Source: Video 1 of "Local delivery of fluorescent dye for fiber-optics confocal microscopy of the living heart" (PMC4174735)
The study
The authors compare two ways of giving fluorescent dye to isolated, living, arrested rat hearts for imaging with a fiber-optic confocal microprobe: dye in the fluid perfusing the heart (a model of systemic delivery), or dye released locally from a foam-agarose carrier around the probe tip.

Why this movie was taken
It is an example of the perfusion method in working heart muscle just beneath the outer surface; from the file order and text it is most likely the right ventricle (the caption does not say). The Sprague-Dewley rat heart is Langendorff-perfused with high-potassium, low-calcium Tyrode's solution containing fluorescein sodium (1:50000). There is one grayscale channel: bright means dye, expected mainly outside the cells; dark means little dye. Each frame is a single optical plane about 26 µm deep, acquired at 12 frames per second; the nominal field is 186 by 130 µm. Brightness and contrast were auto-adjusted. The blue scale bar is unlabelled. No clock is printed.

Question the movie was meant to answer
What tissue structures can be seen, and how are they arranged, when the dye is delivered by perfusion?

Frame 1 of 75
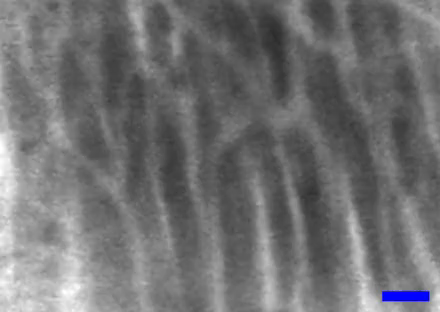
This is a sheet of living ventricular muscle about 26 µm beneath the heart's outer surface, where rod-shaped myocytes lie side by side, joined end to end and through branches, with capillaries and thin interstitial clefts running between them. Normally, depolarization spreads through gap junctions and calcium entry triggers contraction, while the capillaries supply each cell. Here, high potassium should hold the myocytes depolarized with their sodium channels inactivated, and low calcium limits contraction, so the heart is arrested though still perfused. Fluorescein arrives through the coronary vessels; as a small molecule it is expected to leak across capillary walls into the interstitium but to be largely excluded by intact myocyte membranes. The experiment asks whether this contrast reveals tissue architecture.

The dye has already reached this layer: myocytes stand out as roughly parallel dark bands, about 10–15 µm wide, outlined by dye-filled spaces. The straightest, brightest strips, some 5–7 µm across as imaged, are probably capillaries, though dye alone cannot separate lumen from adjacent cleft. Near the centre, oblique bright links join neighbouring strips, perhaps capillary cross-connections or gaps where myocytes branch. Along one flank, myocyte outlines fade into diffuse dye, possibly wider connective tissue or an obliquely cut layer. One frame cannot show flow or confirm arrest.

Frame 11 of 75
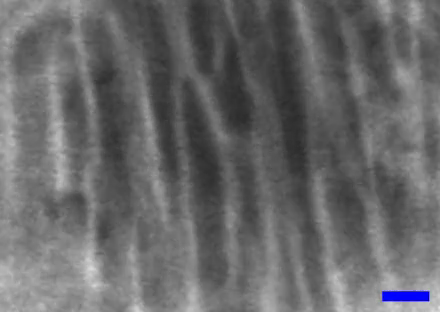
The heart muscle looks mechanically quiet, and the new view comes from the tissue and probe sliding past each other. The arched junction and its attached strips travel together by roughly 90–100 µm, almost still at first and then quickly in one direction, without obvious shortening. A beating heart should show repeated deformation within this 0.8 s, so this fits arrest. Whether the probe or the heart moved is unclear.

The newly exposed myocytes keep their parallel order and remain dark, consistent with membranes excluding fluorescein. Near the centre, an oblique dye-filled strand forks from a longitudinal one and passes the blunt lower edge of a myocyte, where the cell probably ends, branches or leaves the plane. The arch remains continuous with strips on both sides, strengthening the capillary cross-connection reading, though a cleft is still possible. One bright strip stops abruptly beside two rounded, dye-poor patches: perhaps it dives out of plane next to small interstitial cells or obliquely cut myocytes.

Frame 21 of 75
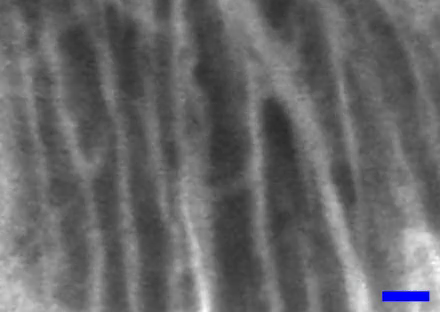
The heart stays mechanically quiet while the probe and tissue continue to slide past each other obliquely, by roughly 100 µm across the fibres and 80 µm along them, fastest around frames 15–19 and then slowing. Junctions keep their shape as they pass, so this is still not contraction.

The myocardium now shows a step in its channel sizes: a dye-filled trunk about 12–15 µm wide splits around the tapered end of a myocyte into a 5–6 µm strip running along the fibres and a broader oblique limb. The trunk is probably a small venule or arteriole feeding or draining capillaries, though a wide interstitial cleft could look similar, and without visible flow the direction cannot be told. Farther along the sheet, two strips converge around a blunt myocyte end, probably a capillary junction.

A faint dye-filled line crosses between two dark myocyte segments lying end to end. It is about 6 µm thick as imaged and meets strips on both sides. An intercalated disc, where gap junctions couple cells, encloses a far thinner cleft, so a thin transverse capillary or an interstitial gap between cell ends is likelier.

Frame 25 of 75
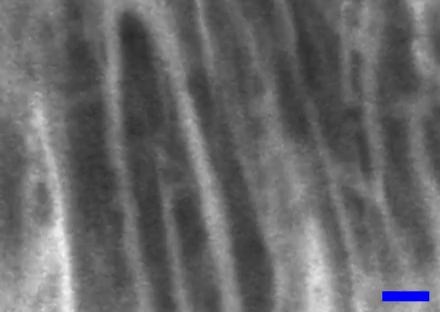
The heart still shows no contraction: the forked vessel travels about 70 µm, in nearly equal parts across and along the fibres, without its limbs bending or shortening. The earlier slowing did not last, since the sliding speeds up again to roughly 270 µm per second by frames 23–25.

The myocardium now looks more like a branching network. Between the fork's limbs, a thin strip appears, and a faint transverse line links it to the broad limb above a squared-off myocyte end. This could be a fine capillary bridge or a gap between cell ends; a disc cleft should be much thinner. The earlier cross-line between two end-to-end segments fades after frame 23, perhaps with a small depth change.

Farther across, two longitudinal strips meet through an oblique link. In rat ventricle, connector capillaries are known to join neighbouring parallel capillaries (PMC5705208), and this link fits that pattern. Broad dye-rich wedges interrupt the myocyte rows, probably wider interstitial clefts where leaked fluorescein collects, although obliquely cut vessels remain possible.

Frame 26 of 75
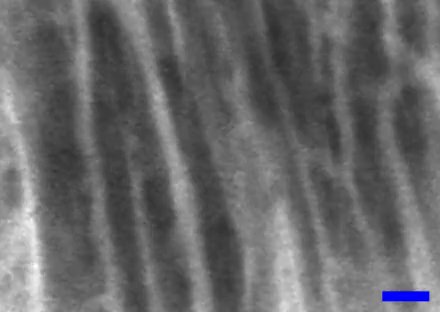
The arrested myocardium slides on as one sheet, about 14 µm in this single frame (1/12 s), obliquely across and along the fibres. The fork's limbs, the thin strip between them and the ladder-like link farther across keep their spacing, so there is still no sign that the myocytes are shortening.

The faint transverse line above the squared-off myocyte end has nearly faded, while the oblique link between the two longitudinal strips persists. The link is therefore the better candidate for a capillary bridge. The fainter line could be an intercellular cleft or fine vessel near the edge of the optical plane, lost through a slight depth change or motion blur.

At the newly exposed side, a longitudinal strip curves over the rounded end of a myocyte toward a bright, dye-rich patch and approaches another strip from above. This is probably another capillary junction, although a cleft around the cell's end could look the same. Myocyte interiors remain dark, consistent with intact membranes.

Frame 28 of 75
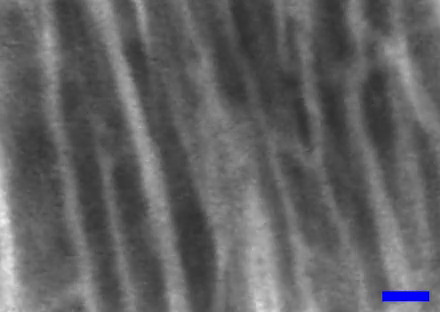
The myocardium still behaves as a passive sheet. It moves about 14 µm in all, obliquely across and along the fibres, with most of that in the first of the two frame steps, so the sliding is slowing. The spacing between strips and the length of the oblique link hold steady, giving no sign of contraction.

The dye-rich patch at the newly exposed side resolves into a branching node. One limb, about 5–6 µm wide, runs obliquely away, a fainter strip continues along the fibres, and a short bridge appears to reach the neighbouring longitudinal strip. Together they wrap the rounded end of a dark myocyte. This makes a capillary junction more likely than an isolated interstitial pool, though connected clefts could still look alike.

Between the fork's limbs, the thin strip fades gradually beyond the squared-off myocyte end, and no distinct transverse line returns. The vessel or cleft is probably tilting out of the optical plane there, so a disc remains unsupported.

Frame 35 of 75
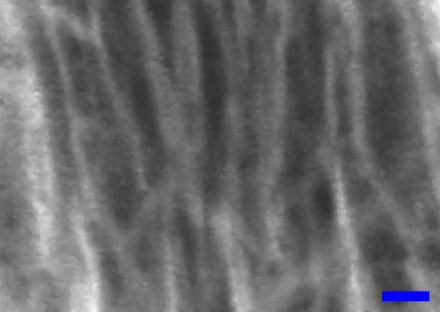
The arrested myocardium pauses for one frame, then slides rapidly past the probe again, about 80 µm across the fibres and 67 µm along them, fastest around frames 31–34 and slowing by frame 35. The oblique link keeps its shape and attachments, so this remains bulk movement without visible contraction. Its persistence over so long a path supports a real connection, probably a capillary bridge.

The two strips flanking a dark, tapering myocyte now prove to converge beyond its tip, and the resulting node gives off divergent limbs. One slants back around the pointed end of a neighbouring myocyte, forming a V. This is probably a capillary junction where myocytes end or branch, though joined interstitial clefts remain possible.

In newly exposed muscle, a bright strip about 4–5 µm wide continues into a thinner, dimmer strip, while its neighbour veers away obliquely. The strips also fan slightly, suggesting that local myocyte direction varies within the sheet. The forked vessel has left the field.

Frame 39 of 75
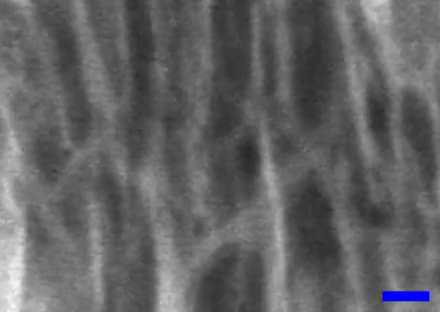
The arrested myocardium stays mechanically passive. It creeps about 13 µm over three frames, then jumps about 22 µm in the last step, nearly equally across and along the fibres. Established junctions are carried along without evident shortening.

The muscle's cross-connections now show better. A dye-filled arch, about 8–10 µm wide, joins two longitudinal strips over the blunt end of a dark myocyte. It is broader than the typical rat capillary known from other work, so it may be a small venule, a capillary with dye-filled cleft around it, or a wide interstitial space.

Across the brighter strip, an oblique dye-filled band separates two myocyte ends lying nearly in line. At about 10 µm, this gap is far too wide for an intercalated disc, so these ends probably do not couple here in this plane. The band sharpens as the tissue jumps, perhaps through a slight depth change.

In newly exposed muscle, strips diverge around a narrow, spindle-shaped dark profile, probably a tapered myocyte or branch.

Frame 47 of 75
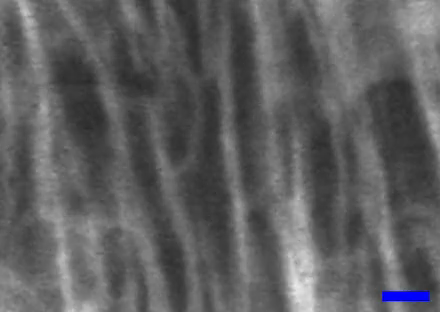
The arrested myocardium still moves as a passive sheet, about 85 µm across and 70 µm along the fibres. It slows by frame 42, nearly stops for two frames, then speeds up to about 350 µm per second in frames 45–46. Even during the pause no myocyte visibly shortens.

The arch and the oblique band, which I described separately, line up while the tissue is nearly still, forming one dye-filled path crossing the bright longitudinal strip between staggered myocyte ends. This is probably a small vessel running across the fibres, or a cleft between groups of cells.

In the newly centred muscle, a fine strip about 4 µm wide curves under a rounded myocyte end into a longitudinal strip, a likely capillary junction. Behind it, a broader strip sidesteps and meets a cross-link that joins several parallel strips. Farther ahead, two thin strips converge on a bright trunk about 11–13 µm wide, perhaps a collecting venule, though without visible flow it could be an arteriole or a dye-filled cleft.

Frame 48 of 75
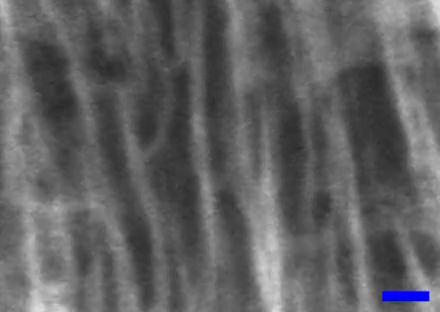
The arrested myocardium slides on as one sheet, about 14 µm obliquely, a little more across the fibres than along them, in this 1/12 s. The likely collecting trunk, its converging strips and the curved junction keep their spacing, so the myocytes still show no shortening.

The muscle beside the trunk now shows how abruptly some myocyte profiles stop. One dark cell ends in a nearly straight transverse edge, sharper than a frame ago, and gives way to a grey zone about as wide as the cell. A step at an intercalated disc could produce such a squared end, but a disc cleft would be far thinner than this zone. It is more likely a dye-holding interstitial space, or another myocyte lying partly outside the optical plane.

Farther across, a broad myocyte profile with a squared near end fades at its far end into a hazy transverse band. Beyond it another dark profile begins, flanked by a newly exposed oblique strip that meets the band, probably a capillary or cleft passing between cell ends.

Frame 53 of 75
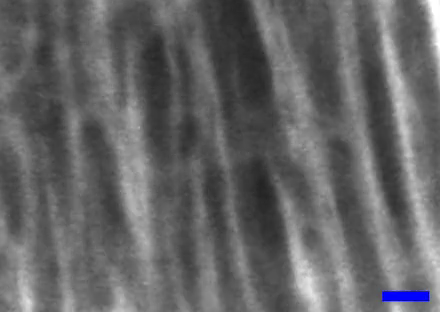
The arrested myocardium glides about 50 µm across and 40 µm along the fibres, fastest around frames 49–51, then almost stops by frame 53. Myocytes and strips keep their spacing even in the still pair, so there is no sign of shortening.

The likely collecting trunk now looks doubtful as a venule: it tapers at its far end into a thin, dim strip. It is more likely a dye-filled interstitial wedge, or a vessel leaving the plane. Nearby straight myocyte ends also turn rounded or diffuse as the tissue slows, so their squareness depended partly on the exact depth or on motion during the scan, weakening the stepped-disc idea. Between two aligned dark profiles, a grey zone about 20 µm long stays dimmer than the clefts, favouring a myocyte partly out of plane.

In newly exposed muscle, a pale link rounds a blunt myocyte end and joins two strips, probably a capillary bridge or cleft. A dark profile about 8 µm across sits between strips, perhaps an interstitial cell or a myocyte tip.

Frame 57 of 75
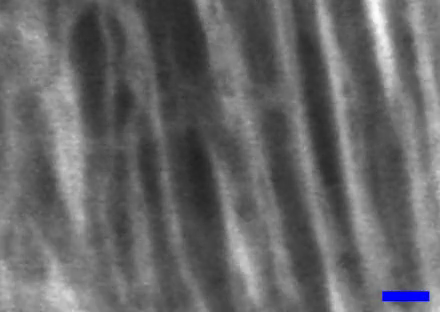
The arrested myocardium remains a passive sheet, carried about 25 µm across and 16 µm along the fibres. It barely moves at first, covers more than half the distance between frames 55 and 56, then slows, and in the last step its motion along the fibres begins to turn back. Myocyte ends and the strips between them keep their spacing throughout, so the jump looks like slip between probe and tissue rather than contraction.

Several structures survive this change of speed. The pale link over the blunt myocyte end persists, supporting a real capillary bridge or cleft. The grey zone between the aligned dark profiles stays dim, still favouring a myocyte partly out of plane. A faint transverse line also persists just beyond two neighbouring dark profile ends; it spans more than one cell, so a thin cross-capillary or shared cleft is likelier than a single intercalated disc.

In newly exposed muscle, a bright strip about 6–8 µm wide dims abruptly and continues obliquely, probably as a vessel or cleft tilting out of plane. Nearby, a dark myocyte tapers between two strips, with a small dye-poor profile beyond its tip, perhaps an interstitial cell or another cell's edge.

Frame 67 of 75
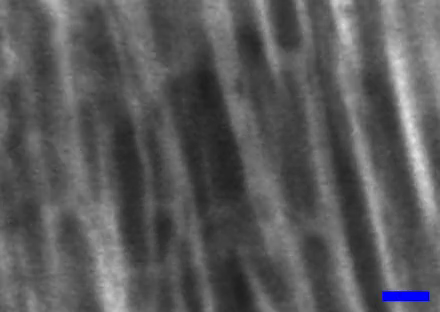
The arrested state gets its best test yet: from frame 59 to 65, half a second, the myocytes stay within about 2 µm of the same place relative to the probe, with no change in spacing. Isolated perfused rat hearts beat about five times a second in other work (PMC3953749), so a working one should have twitched two or three times here. The slip also reverses: after travelling one way since the start, the tissue moves back about 12 µm along the fibres before the pause and, after it, roughly 40 µm along and 11 µm across them. One dark profile looks slightly longer after the jump, the opposite of shortening and probably scan stretch.

The reversal brings back muscle seen around frames 47–53, with its cell ends and strips arranged as before, so these are lasting structures. The broad, dark profile before the grey zone shows its slanted other end again. A faint lengthwise line suggests two closely apposed myocytes. At about 55 µm in plane, it is less than half the mean length of about 120 µm measured in adult rat ventricle (PMC3424978), so the cells probably tilt out of plane.

The brightest strip, about 7 µm wide, stays bright for about 65 µm and dims at both ends, fitting a vessel tilting through the plane. Two other strips merge beneath a rounded myocyte end, probably a capillary junction or joined clefts.

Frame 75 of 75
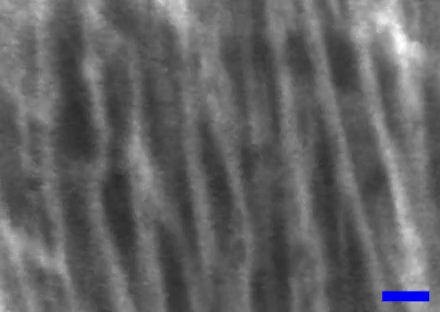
The arrested myocardium ends as it began, a mechanically passive sheet. It continues its backward slide, fastest in the first step at about 22 µm across and 44 µm along the fibres, slows to about 9 µm per frame around frames 70–71, then speeds up. Between frames 72 and 73 the view changes too much for any structure to be followed, a larger jump along the surface or a change of depth; it then settles in frames 74–75 with no visible shortening. The cell rows lean steeply at frame 72 and straighten once still; this is scan skew, not reorientation. Rows still diverge modestly in the still pair, supporting real variation in myocyte direction.

The muscle that passes in frames 68–71 includes cells first seen in frames 44–50: the strip curving under one rounded myocyte end and the squared end of the broad cell return about 1.7 s later in the same arrangement. This supports fixed architecture, with no sign of remodelling. The strips beneath the other rounded myocyte end form a clear U in frames 68–69, fitting a capillary link or joined clefts. In the last field, one strip weaves between two staggered myocytes, with a side link under one cell's rounded end. Farther across, two strips separate around another cell's tapered tip. An irregular dye-rich patch is probably an interstitial pool or an obliquely cut vessel.

Perfused fluorescein thus reveals parallel, dye-excluding myocytes within a cross-linked network of dye-filled spaces, but cannot reliably separate capillaries from clefts.

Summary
In this ventricular sheet, myocytes coupled end to end normally contract together while capillaries between them supply oxygen and fuel. High potassium should keep their sodium channels inactivated, and low calcium limits contraction. Fluorescein arrives through the coronary vessels and is expected to leak into the interstitium but stay out of intact cells.

From 0 s, the myocytes are parallel, dye-poor bands between dye-filled strips, and they remain so to 6.2 s, consistent with intact membranes. The sheet is still until about 0.3 s, then slips past the probe in bursts, obliquely across and along the fibres, covering about 0.7 mm in one direction by 4.7 s. Notable bursts come at 1.8–2.0, 2.5–2.75 and 3.6–3.75 s. The slip then reverses, mainly along the fibres at first, and is fastest at 5.5–5.75 s. Junctions ride along largely unchanged, and no myocyte visibly shortens. The best test is the near-stationary period at about 4.8–5.3 s, when a working rat heart should have twitched. Successive regions show strips that fork, converge and cross-link around myocyte ends. After the reversal, muscle first seen around 3.6–4.3 s returns with its cell ends and strips in the same arrangement. Neither flow nor dye wash-in is visible, so the new views come from movement, not from tissue remodelling.

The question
The movie answers partly. Perfused dye shows myocytes by exclusion, as roughly parallel, tapering or blunt-ended profiles, commonly 10–15 µm wide, with modest local variation in direction. Between them lie lengthwise dye-filled strips, many 4–7 µm wide as imaged and probably capillaries, linked by oblique or arched connections (frames 1, 25, 39). Wider dye-rich wedges are probably interstitium (frames 25, 53). A 12–15 µm trunk before the fork is probably a small vessel (frame 21, limbs in frame 25). Frames 53, 60 and 75, nearly still, show the parallel order most reliably. Dye location alone cannot separate vessel lumen from cleft, arteriole from venule, or cell ends from cells leaving the plane. No intercalated disc is convincingly identified.

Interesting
Cross-links often pass around blunt or tapered myocyte ends (frames 25, 39, 75). Capillaries may cross between cell rows where staggered ends leave space. I am moderately sure of the association, less so that the links are vessels. A large dextran retained in plasma, with fluorescein in a second channel and membrane staining, would test this.

Some aligned dark profiles are separated by grey zones, about 20 µm long in frame 53, dimmer than the clefts. A myocyte tilting partly out of plane is likeliest, and the neighbouring 55 µm profile (frame 67), less than half the mean adult rat myocyte length of about 120 µm (PMC3424978), fits cells leaving the plane. A damaged cell admitting some dye is possible but unsupported. Confidence is low to moderate. Depth stacks with a membrane-impermeant death dye would decide.

Dye-rich wedges and patches recur beside well-ordered rows (frames 25, 75). They might be collagen-rich septa or interstitial swelling during crystalloid perfusion. Confidence is low, because obliquely cut vessels could look alike and contrast was auto-adjusted. Fixed-contrast imaging of the same site over time, followed by collagen and endothelial staining, would separate them.

